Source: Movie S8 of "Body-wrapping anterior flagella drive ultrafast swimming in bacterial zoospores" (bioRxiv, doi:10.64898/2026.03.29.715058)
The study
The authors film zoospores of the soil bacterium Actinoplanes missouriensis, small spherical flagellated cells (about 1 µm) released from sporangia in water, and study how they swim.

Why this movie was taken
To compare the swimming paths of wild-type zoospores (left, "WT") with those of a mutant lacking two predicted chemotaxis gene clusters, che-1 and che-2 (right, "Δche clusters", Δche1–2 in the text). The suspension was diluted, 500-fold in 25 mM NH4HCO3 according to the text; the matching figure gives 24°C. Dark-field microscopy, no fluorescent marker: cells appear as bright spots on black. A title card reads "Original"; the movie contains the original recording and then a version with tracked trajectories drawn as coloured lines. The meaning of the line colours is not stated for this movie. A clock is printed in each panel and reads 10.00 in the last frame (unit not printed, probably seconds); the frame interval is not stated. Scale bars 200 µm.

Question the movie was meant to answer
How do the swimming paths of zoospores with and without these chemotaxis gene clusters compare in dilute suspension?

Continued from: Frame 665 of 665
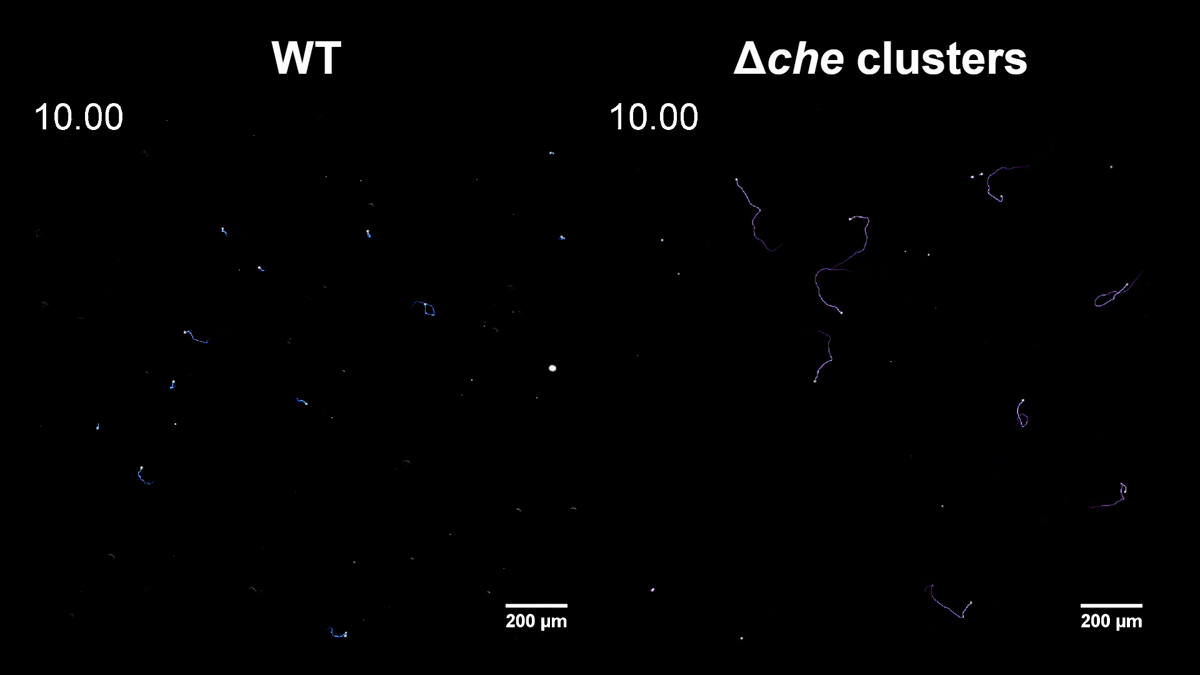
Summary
*Actinoplanes missouriensis* zoospores disperse by turning flagellar motors. In well-studied bacteria, Che signalling sets when a motor changes direction or speed but does not power it. In the untracked recording (0.00–9.95, probably seconds), most bodies in both strains stayed put, but about a dozen mutant cells at a time swam among them from the first 0.15, in scattered directions. The wild type had fewer and mostly slower swimmers.

The tracked version drew the same swimming as paths. Mutant cells averaged about 60–115 µm per second, and the fastest reached 120 over several seconds, while still bending, looping and making U-turns. Most moving wild-type cells averaged 13–40 µm per second and stayed within tens of micrometres. Two were faster: the central one, at about 65 µm per second, looped, ran about 100 µm from about 4.35, then coiled again by 10.00, and another crossed the lower edge at 80–85. Swimming and turning therefore both persist without *che-1* and *che-2*, and Che signalling may limit speed, path persistence or both in the wild type.

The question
The movie largely answers how the paths compare in these two fields. Zoospores lacking both clusters swam faster, longer and straighter paths. Over 60 µm of path they ended about 86% of that distance away, against 70% in the wild type. Turns of more than 60° came about 0.4 times per 100 µm in the mutant and 1.2 in the wild type. Per second the rates were about equal, near 0.35, so the difference per distance goes with the slower wild-type swimming. Frames 453, 537, 621 and 665 show the paths best; frame 369 gives the first short mutant tracks.

The comparison rests on 7 wild-type and 21 mutant tracks (a mutant cell can contribute more than one), from one field per strain and flat projections, and turns shorter than about 0.1 s would be missed. The movie shows no gradient, so it does not test chemotaxis itself, and it cannot say whether the missing clusters caused the speed difference.

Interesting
1. Mutant zoospores still turn sharply without either cluster, sometimes at right angles or through closed loops. Turns could come from motor pauses, uneven thrust among flagella, contact with the glass, or remaining signalling genes. I am confident of the turns, not their cause. Test: film labelled flagella at high speed, far from and near glass, in a mutant also lacking any remaining *che* genes.

2. The mutants outpace most wild-type cells, although Che proteins should not power the motor. The phosphorylated response regulator might act as a brake, as in *Sinorhizobium meliloti* (PMC13556227), or frequent brief reversals too quick to resolve could make wild-type cells look slow. I am confident of the difference in these fields, and unsure of the mechanism. Test: measure speeds at higher frame rate in cells matched for time since release across replicates, complement each cluster, and record motor rotation in tethered cells.

3. One wild-type zoospore alternates between coiling and running at speeds close to the slower mutants. This could be a run-and-reorient programme or intermittent surface contact. Confidence is low, from one cell. Test: track many cells in three dimensions and compare switching in wild-type, single-cluster and pilus mutants.

